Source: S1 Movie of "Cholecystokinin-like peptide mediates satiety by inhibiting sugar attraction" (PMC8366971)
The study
The authors ask how nutritional state (starved or refed) affects sweet taste and feeding in the brown planthopper and in Drosophila melanogaster, looking at the neuropeptide sulfakinin and the sugar receptor Gr64f.

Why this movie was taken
It belongs to the Drosophila tests of sugar-sensing taste neurons. The on-screen label reads Gr64f-GAL4>Chrimson: the red-light-gated channel CsChrimson is expressed in Gr64f-GAL4 neurons, so that red light can activate them. Flies for optogenetics were fed all-trans retinal. It is a single-panel colour video of one adult fly, with head and thorax in side view; no fluorescent marker is shown. The related figure legend says the fly is immobilised in a pipet tip (the methods describe a glass slide). The methods give 620 nm light, 0.03 mW/mm², usually continuous; the intensity and the on and off times in this movie are not stated. No clock, frame interval or scale bar is given.

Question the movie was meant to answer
Does light activation of Gr64f-GAL4 neurons affect the fly's feeding-related movements, in particular those of the proboscis, and if so, how?

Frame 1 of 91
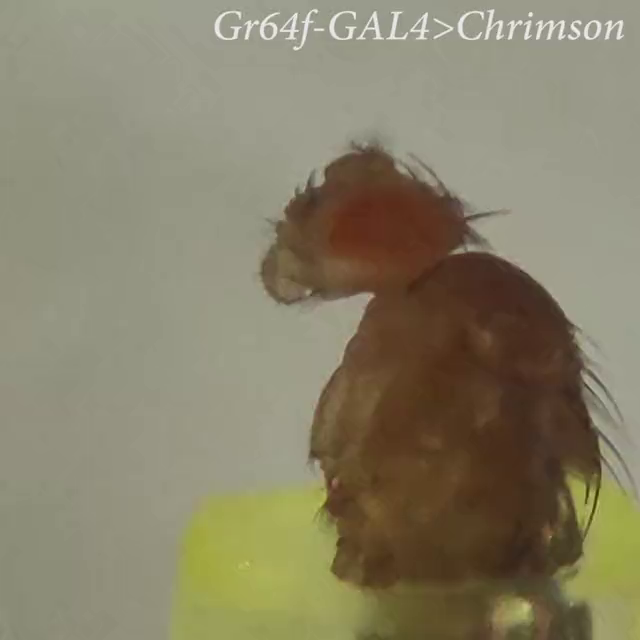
The fly is at rest with its feeding organ stowed: the proboscis is folded against the underside of the head, with only a short, blunt bulge at the lower front of the face and nothing reaching beyond it. In *Drosophila*, the proboscis is a jointed tube of rostrum, haustellum and labellum. Sweet-sensing neurons in taste hairs on the labellum and legs express Gr64f, a sugar co-receptor. Sugar makes them fire, their axons excite circuits in the subesophageal zone, and motor neurons drive the muscles that swing the rostrum out, unfold the haustellum and spread the labellar lobes. Hunger generally makes this reflex easier to trigger.

Here CsChrimson replaces sugar as the trigger. With retinal bound, red light opens the channel, cations enter and the Gr64f neurons depolarise, so the test is whether their activity alone can move the proboscis. Gr64f-GAL4 also labels neurons outside the mouthparts, so any response need not come from the labellum alone.

The head and thorax protrude from the holder, leaving the proboscis free to move. I see no obvious red illumination, so this is probably the pre-stimulus baseline, although a single frame cannot show that the neurons are silent.

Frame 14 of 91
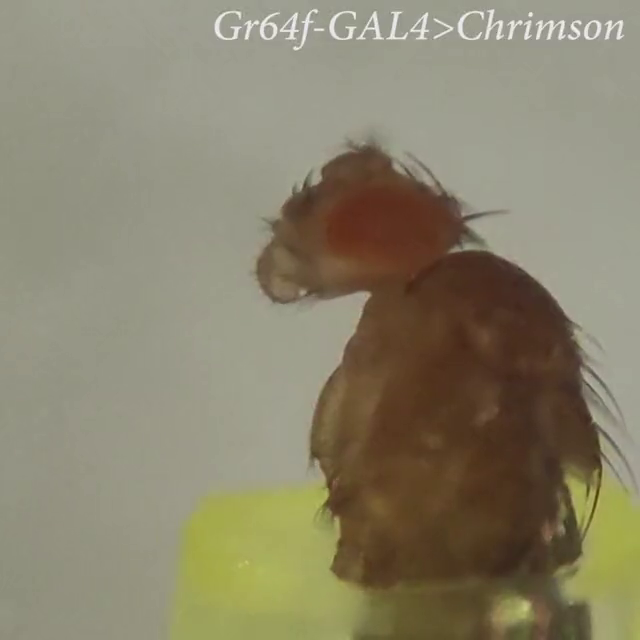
The feeding motor programme stays off: the proboscis remains folded under the head throughout this interval, with no swing of the rostrum and no unfolding of the haustellum. The head eases forward very slightly around frames 5–11 and then begins to settle back, carrying the labellum with it while the thorax and the holder stay almost still. This is therefore a small real neck movement rather than feeding, and it shows that the fly can move its head a little with no obvious light stimulus.

The steady, folded proboscis makes the pre-stimulus reading more likely, since no red illumination is obvious yet. It also suggests that the visible lighting is not driving the Gr64f neurons hard enough to trigger extension. That matters because CsChrimson absorbs across much of the visible spectrum and could respond to white light. Weak firing below the threshold for extension would look the same, so the neurons may not be fully silent. The fly also shows no spontaneous extension so far, giving a quiet background for judging any later response.

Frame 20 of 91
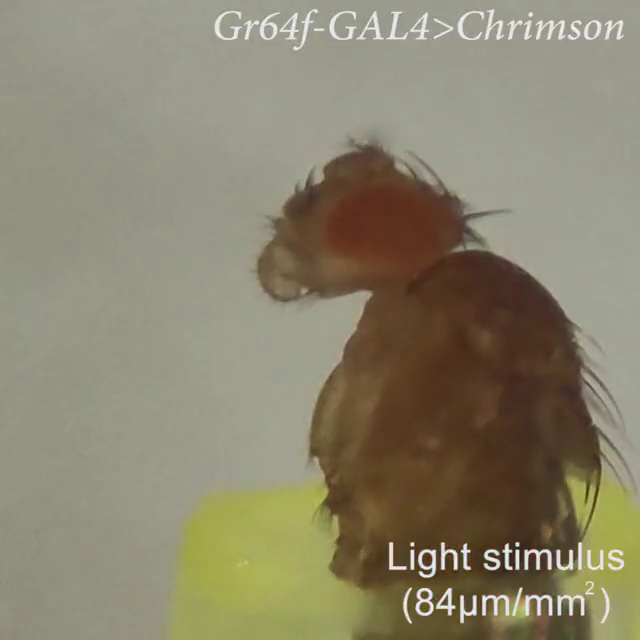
The fly has reached the start of the test with its feeding programme still off: the light-stimulus caption first appears in this frame, and the proboscis is still folded under the head. The caption supports the earlier reading that the preceding frames were a pre-stimulus baseline. The illumination over the fly and its surroundings has not changed at all, however, so the stimulus has probably not yet reached the fly and the caption marks only that it is imminent.

Once the light arrives, CsChrimson channels should open within milliseconds and depolarise the Gr64f neurons, but spikes must still pass through the subesophageal zone to motor neurons before muscles can move the rostrum. A still proboscis in this frame is therefore no evidence that the light has failed.

The printed "84 µm/mm²" is probably meant as µW/mm², nearly three times the intensity in the methods, favouring strong activation.

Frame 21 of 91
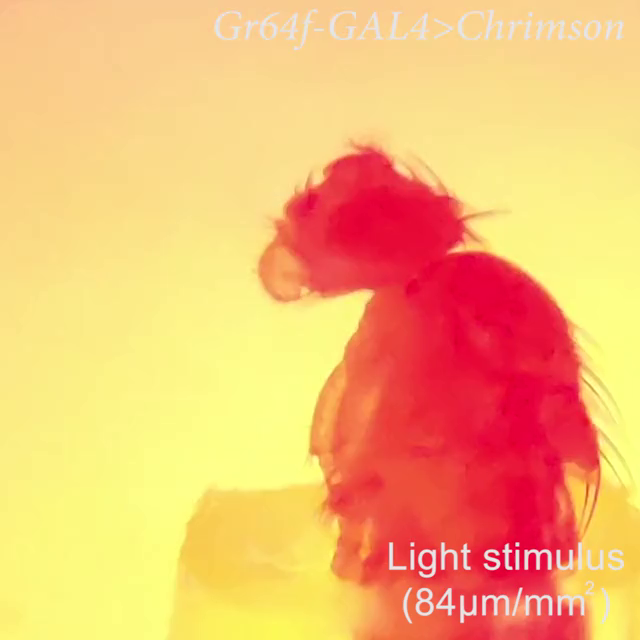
The Gr64f neurons now receive their optogenetic drive, but the motor output has not yet followed: light floods the head, mouthparts and thorax, while the proboscis stays folded against the face with the same outline as one frame earlier. The caption led the light by about one frame, and the change in illumination is the better guide to stimulus onset.

CsChrimson is probably already opening and depolarising the sweet neurons. Long-wavelength light passes well through fly cuticle, so it can reach cell bodies in the labellum and elsewhere that Gr64f-GAL4 is active. Their spikes must still recruit subesophageal circuits and motor neurons, and the muscles must build force, so a short lag is expected. Without a frame interval, I cannot measure it.

The head does not jerk either, so there is no sign of an immediate visual startle, although flies see this light only weakly.

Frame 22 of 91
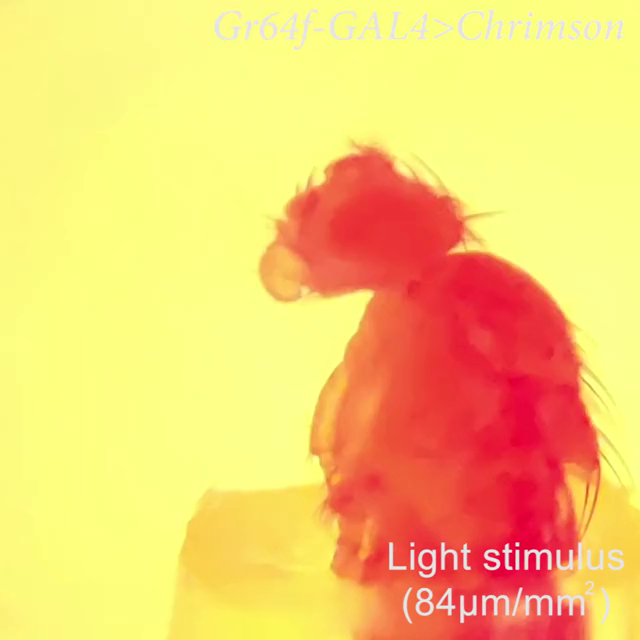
The feeding motor programme is still off one frame into the light: the labellar bulge keeps the same outline against the face, and the rostrum has not begun to swing out. Head and thorax hold their posture too, so neither the neck nor the mouthpart muscles show a visible response yet.

The illumination has become brighter and more even since the last frame, so the light was probably still rising, or the camera still adjusting, when it first appeared. The Gr64f neurons may therefore have had their full drive for only about one frame. In other work CsChrimson currents rise within milliseconds, so the sweet neurons are probably already firing. The delay would then lie downstream, while subesophageal circuits sum this input to the threshold of the proboscis motor neurons and the muscles build force. A drive too weak to cross that threshold would look the same so far, and only later frames can separate the two.

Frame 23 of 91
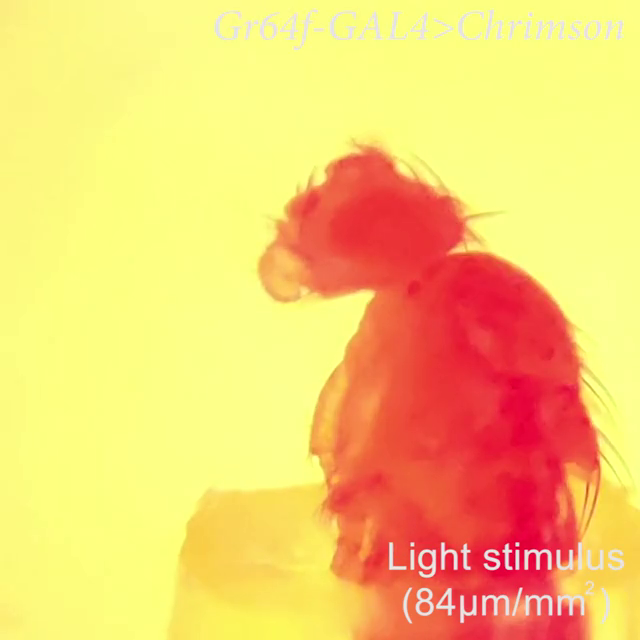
The feeding motor programme is still off in the second frame after the light appeared. The labellar bulge sits against the face with essentially the same outline, and neither the rostrum nor the haustellum has begun to move. The head, neck and leg bases also hold their posture, and the faint changes in shading over the thorax are too small to count as muscle activity.

The light has barely changed since the last frame, so the Gr64f neurons are now probably under steady drive. If they are firing, the output is still being held below the threshold for movement, either because subesophageal circuits are still summing the input or because the muscles have not yet built enough force to unfold the proboscis. A drive too weak to trigger extension remains possible, and without a frame interval this lag cannot be compared with the latency of a sugar-evoked response.

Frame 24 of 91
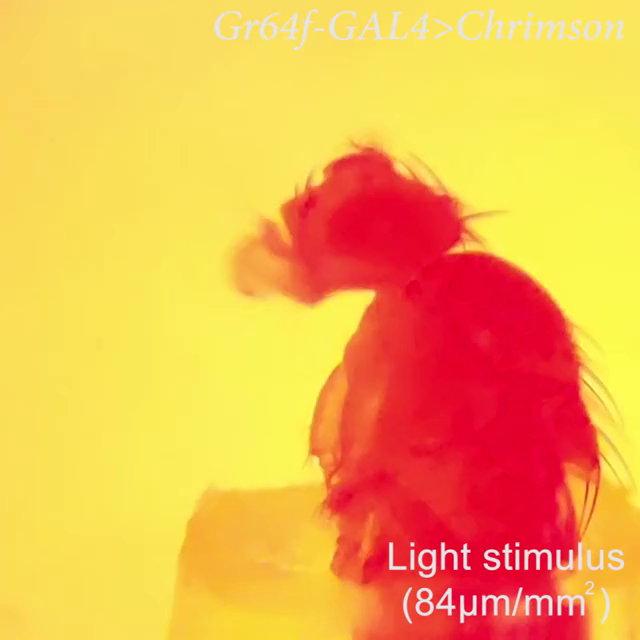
The feeding motor programme has switched on: the rostrum is swinging out from the head, carrying the labellum forward. A finger-like process, probably a maxillary palp, now stands clear of the face with a gap behind it. Because the palps sit on the rostrum, this points to rotation at its base rather than labellar swelling. The labellum is smeared while the thorax stays sharp, so the movement is fast and still under way. The haustellum does not yet look fully unfolded, nor can I see the lobes spreading.

In other work, motor neuron MN9 drives the muscle that lifts the rostrum, and other motor neurons extend the haustellum and open the labellum. Gr64f input has probably just brought MN9 to threshold, about three frames after light appeared. This weakens my "too weak a drive" alternative. The quiet baseline makes a spontaneous extension unlikely, but one fly without a no-retinal control cannot exclude a response to the light itself.

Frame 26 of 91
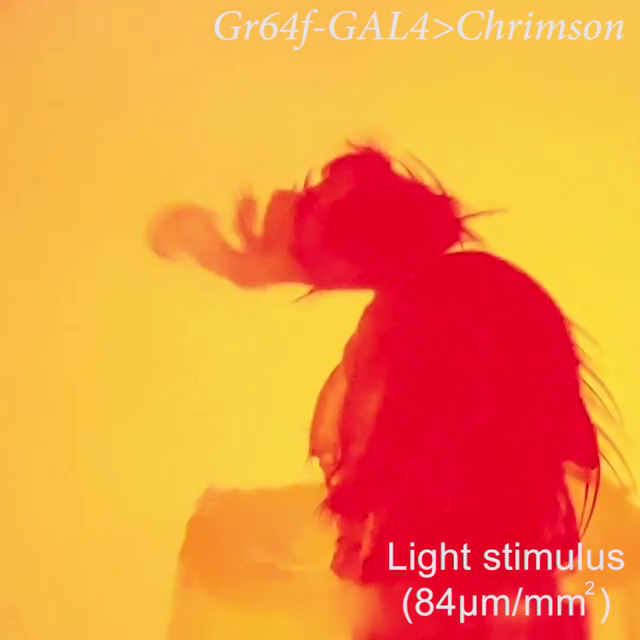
The feeding motor programme is carrying the proboscis well out from the face: rostrum rotation is followed by unfolding of the haustellum, which angles upward and takes the labellum far ahead of the head. The labellum was a broad smear one frame ago and is now a rounded but still soft-edged tip. Its last step was about two-thirds as long as the one before, so it is still travelling fast, and nothing here shows that it has reached its limit. The haustellum still meets the rostrum at a sagging bend, so the joint between them is not yet straight. The slender process I took for a maxillary palp has moved forward with the proboscis base, supporting rotation of the rostrum.

In other work, MN9 lifts the rostrum and MN4 extends the haustellum, yet silencing MN9 blocks both movements (PMC7316511). Gr64f input has therefore probably recruited haustellum extensors alongside MN9, although some unfolding could follow mechanically from rostrum rotation. The thorax and most of the head stay still, which argues against a general struggle. No food is visible at the labellum, so the extension proceeds without apparent sugar contact. Whether the labellar lobes have spread cannot be resolved.

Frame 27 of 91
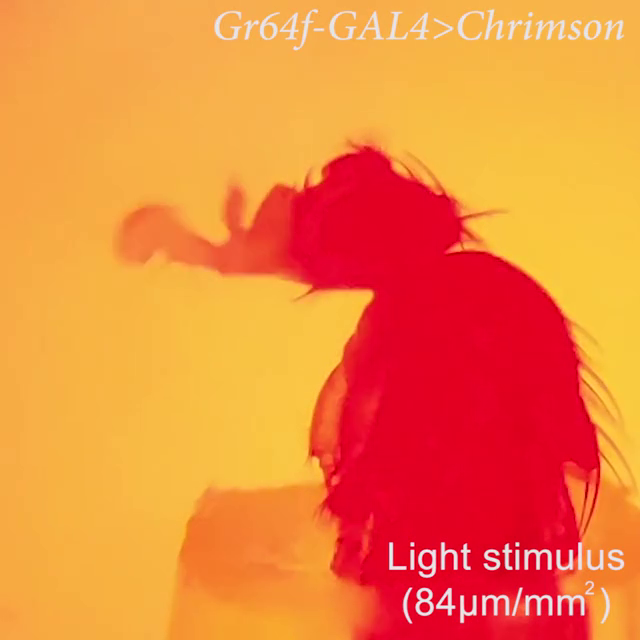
The motor programme is still pushing the proboscis outward: the rostrum has swung further forward and up, carrying the palp-like process with it, and the haustellum has come more into line with the rostrum, so the sag at the joint between them has mostly gone. The labellum has moved clearly further from the face, by about as much as in the previous step, so the extension is not yet slowing.

Continued extension under steady light fits sustained Gr64f input keeping the rostrum and haustellum motor neurons active together. The straighter joint probably reflects haustellum extensors catching up with rostrum lift, although the rostrum's own movement could contribute.

The labellum's end now curves downward, with a clearer notch on its underside. That could be labellar flexion or the start of lobe spreading, each under its own motor control in other work, but this side view cannot separate them. Head and thorax stay still, so the output remains confined to the mouthparts.

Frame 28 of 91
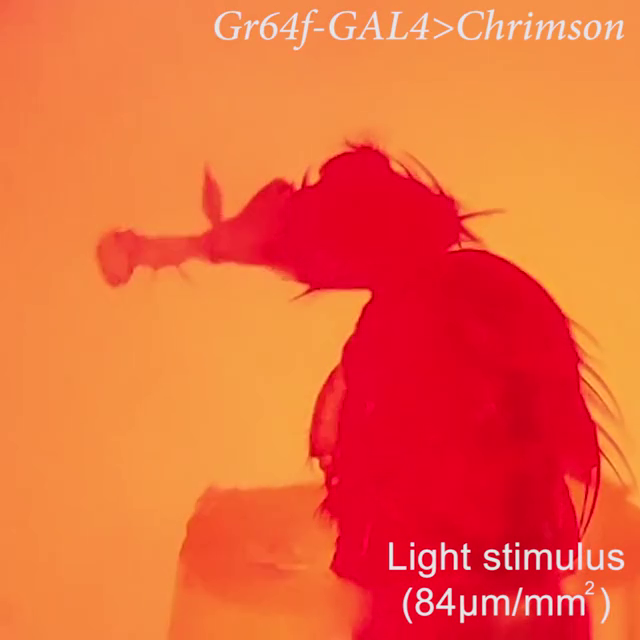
The proboscis has reached its longest extension so far and is now probably being held there. The haustellum has straightened into a nearly level tube in line with the rostrum, and the labellum reaches slightly further from the face. The curved haustellum and smeared tip of one frame ago are now sharp enough to show fine hairs, so movement has slowed greatly. The tapered process has moved forward with the junction of rostrum and haustellum, which strengthens its identification as a maxillary palp.

The labellum now forms a broad end piece, set off from the haustellum by a distinct boundary and turned across its axis. This makes labellar opening more likely than before, but in profile I cannot confirm that the two lobes have parted.

Sustained Gr64f drive probably keeps the rostrum and haustellum motor neurons firing, balancing the elastic recoil of the cuticle. Head and thorax keep their posture, so the response remains selective for the mouthparts. The darker background may be camera adjustment, so I do not read it as a weaker stimulus.

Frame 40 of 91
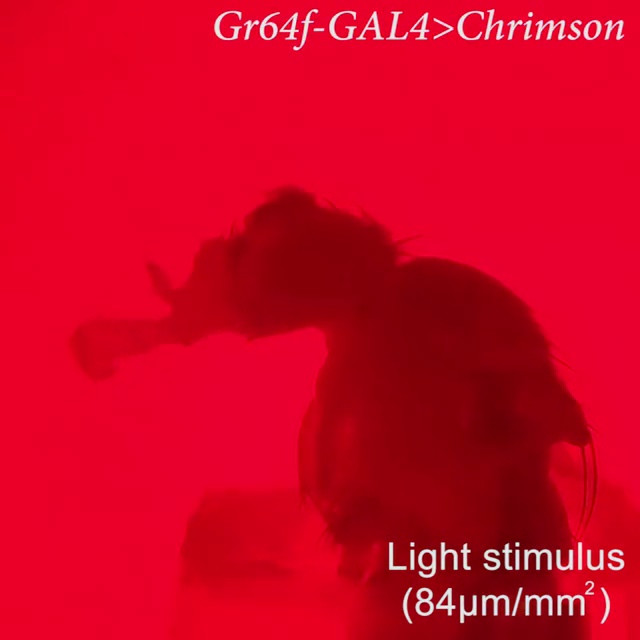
The feeding motor programme stays engaged and now recruits the neck. The proboscis remains extended throughout, as expected if Gr64f drive keeps the rostrum and haustellum motor neurons active. Around frames 37–38 it lies in a straight, downward line and reaches further from the head than at frame 28. In the last frames the haustellum swings back up to level and the tip draws toward the face, with the labellum still turned down. Motor output to the joints is therefore probably being adjusted under continued drive, rather than the tube being locked open.

The head moves forward and down and tips nose-down, starting near frame 30, and the neck junction opens. The front of the thorax follows a few frames later and travels only about a quarter to a third as far, so most of the lean is neck movement rather than the head riding on the thorax. Much of the proboscis dip simply follows the head. My view that the response was confined to the mouthparts no longer holds.

In other work, flies move the head toward sucrose even with the rostrum and haustellum joints glued (PMC7316511), so this could be part of a reach toward expected food, perhaps with leg sweet neurons activated too. Bracing or struggle against the holder would also fit. The darker scene may reflect camera exposure, so I cannot infer a change in stimulus strength.

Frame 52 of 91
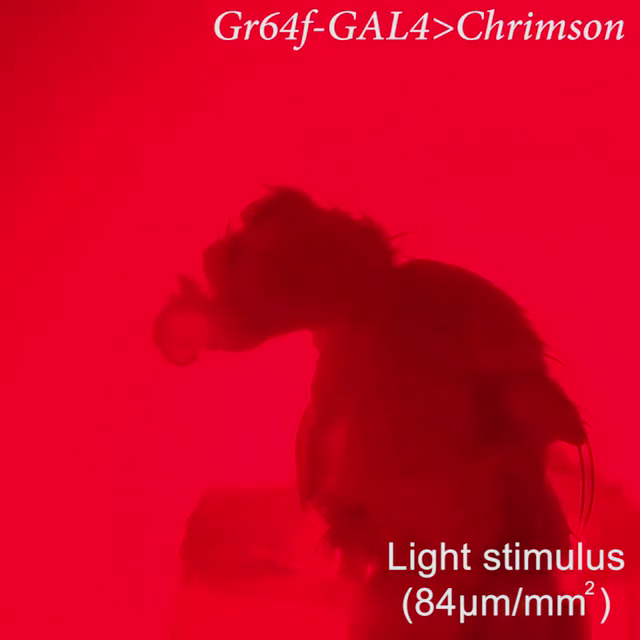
The feeding motor programme no longer holds the full reach, although the light is still on. The proboscis shortens steadily, several times more slowly than it extended: the haustellum's visible length shrinks first, then the rostrum draws back, bringing the maxillary palp close to the face. It is not stowed, because the labellum still projects well ahead of the head, with roughly a third of the greatest extension left.

The labellum changes from a narrow, downturned end into a rounded disc with a darker rim. It had this same rounded profile while the proboscis was folded before the light, so the change fits the haustellum folding back toward its resting pose. A slight turn out of the side view or some lobe spreading could add to it, but I cannot see two parted lobes.

Extensor motor drive is probably falling, perhaps through adaptation of Gr64f neurons or downstream circuits, or because the extension found no food. This could also be the retraction phase of a repeated cycle: in other work, driving Gr5a sweet neurons with Chrimson gave repeated complete extensions, whereas constant MN9 activation held the proboscis displaced (PMC5315463). The head and thorax keep their forward lean with only small shifts, so this is mainly a proboscis movement.

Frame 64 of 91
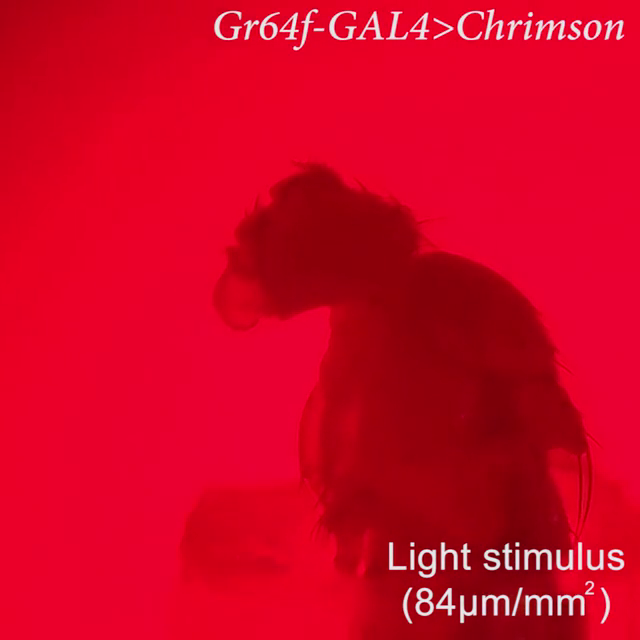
The fly withdraws from its reach although the light stays on. The rostrum draws back and the maxillary palp closes against the face, while the head lifts and moves back with part of the thorax lean. Most of this happens in the first half of the interval, after which the posture barely changes. The labellum is again a rounded bulb against the front of the face, close to its pre-light position; any extension left is no more than about a tenth of the greatest reach.

The body lean partly reverses along with the proboscis, which makes a coordinated reach somewhat more likely than unrelated struggling, though relaxation after bracing would also fit. The thorax remains further forward than before the light. No new extension follows here, so a rapid extend-retract cycle gains no support.

Steady light is therefore not holding the extension. CsChrimson desensitisation, adaptation or depolarisation block in Gr64f neurons, and waning central drive could each let extensor output fall, with retractor muscles and elastic recoil folding the proboscis. The circuit could also retract actively when no food is met. Without recordings these causes cannot be separated.

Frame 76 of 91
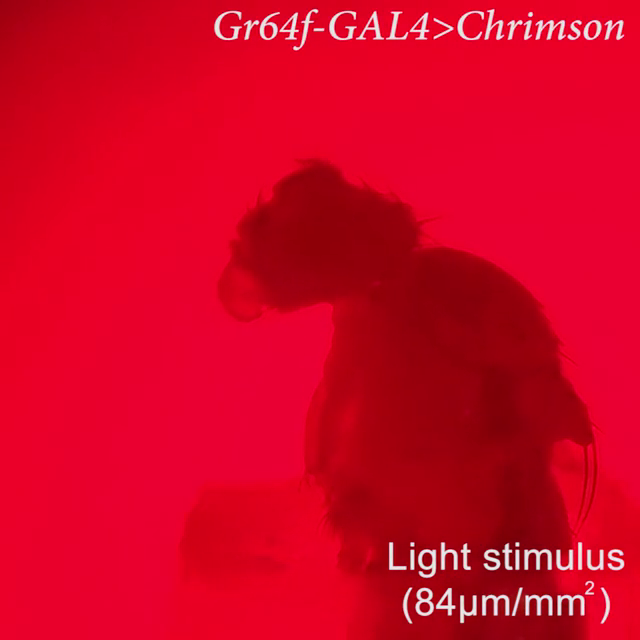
The feeding motor programme stays low under continued light: the proboscis remains folded, with the labellum a rounded bulb against the face much as it was before the light, and no new swing of the rostrum or unfolding of the haustellum. The labellum creeps back by only a few per cent of the full reach and otherwise follows the head. The thorax continues to ease upward and backward, slowly and by a small amount, but stays further forward than at the start, so the body is still relaxing out of its earlier lean.

This long quiet period makes a brief pause between repeated extensions less likely. That is notable because driving Gr5a sweet neurons with Chrimson gave repeated complete extensions in other work (PMC5315463). The quiet fits a lasting fall in extensor drive, through fading Gr64f output or adaptation in the downstream circuits, although muscle fatigue could contribute. Because the labellum sits near its resting place, it gives no sign of residual drive. Light that returned after a dark interval could show whether the response recovers, though not by itself which step had faded.

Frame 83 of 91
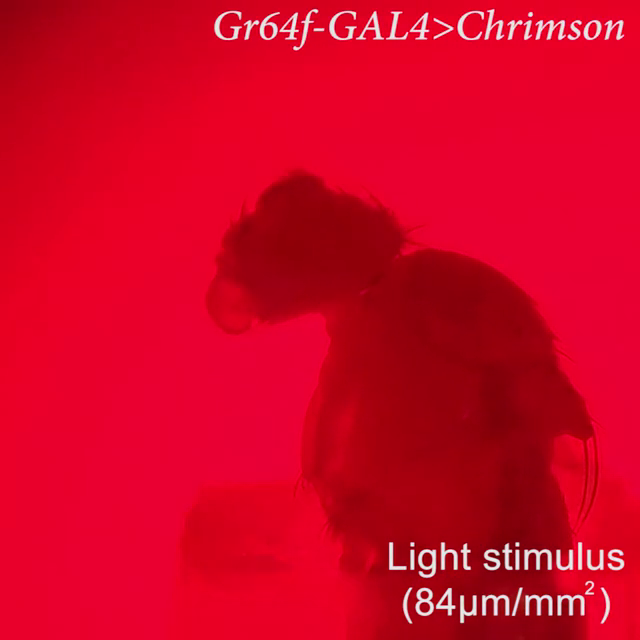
The fly starts to reach forward again, but with its neck rather than its proboscis. The head moves slowly and steadily forward and down, widening the neck junction until a small gap shows between head and thorax, while the thorax follows only slightly. The labellum stays a rounded bulb close to the face and is carried along by the head, with no clear rostrum swing or haustellum unfolding.

Neck motor output has therefore changed while proboscis extensor drive stays low under continued light. This ends the backward relaxation of my last note, and shows that the fly can still move, so general exhaustion is unlikely to explain the folded proboscis; local fatigue of proboscis muscles remains possible. In the first response the head and thorax leaned only after the proboscis was out, so the head can now move without full extension. The movement could be a weak food search, preparation for another extension, or postural adjustment against the holder, and Gr64f drive need not be its cause.

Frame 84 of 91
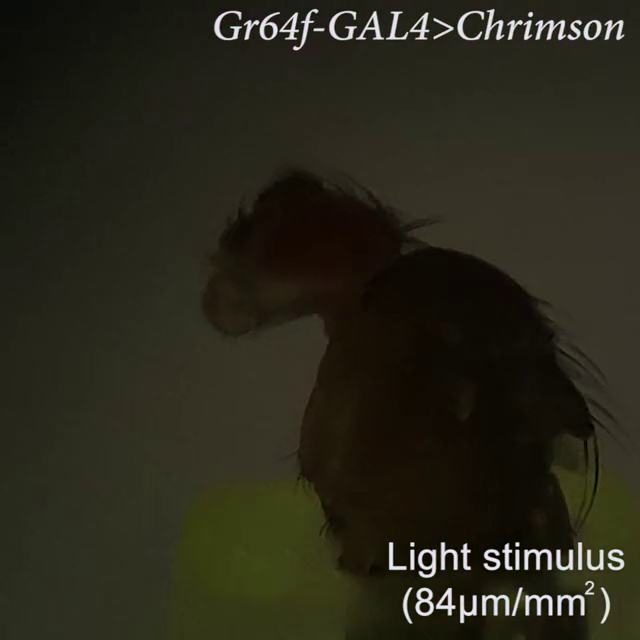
The Gr64f neurons have just lost their optogenetic drive: the light over the fly goes out between these frames, although the caption is still showing, so once again it does not mark the stimulus exactly. Proboscis posture does not visibly change with it. The labellum remains a rounded bulb folded against the front of the face, and the head keeps its forward, lowered position over an almost still thorax, with the neck junction still open.

In other work, CsChrimson closes within tens of milliseconds, so the sweet neurons are probably repolarising, while central and motor activity may outlast them briefly. The main withdrawal came well before this, so light-off cannot have caused it. That supports fading output under steady light.

With the proboscis already near its resting pose, light-off has little extension left to remove. The head is the more useful readout: a return toward the thorax over the next frames would be compatible with light having supported its forward posture, whereas no change would favour posture that does not depend on ongoing drive.

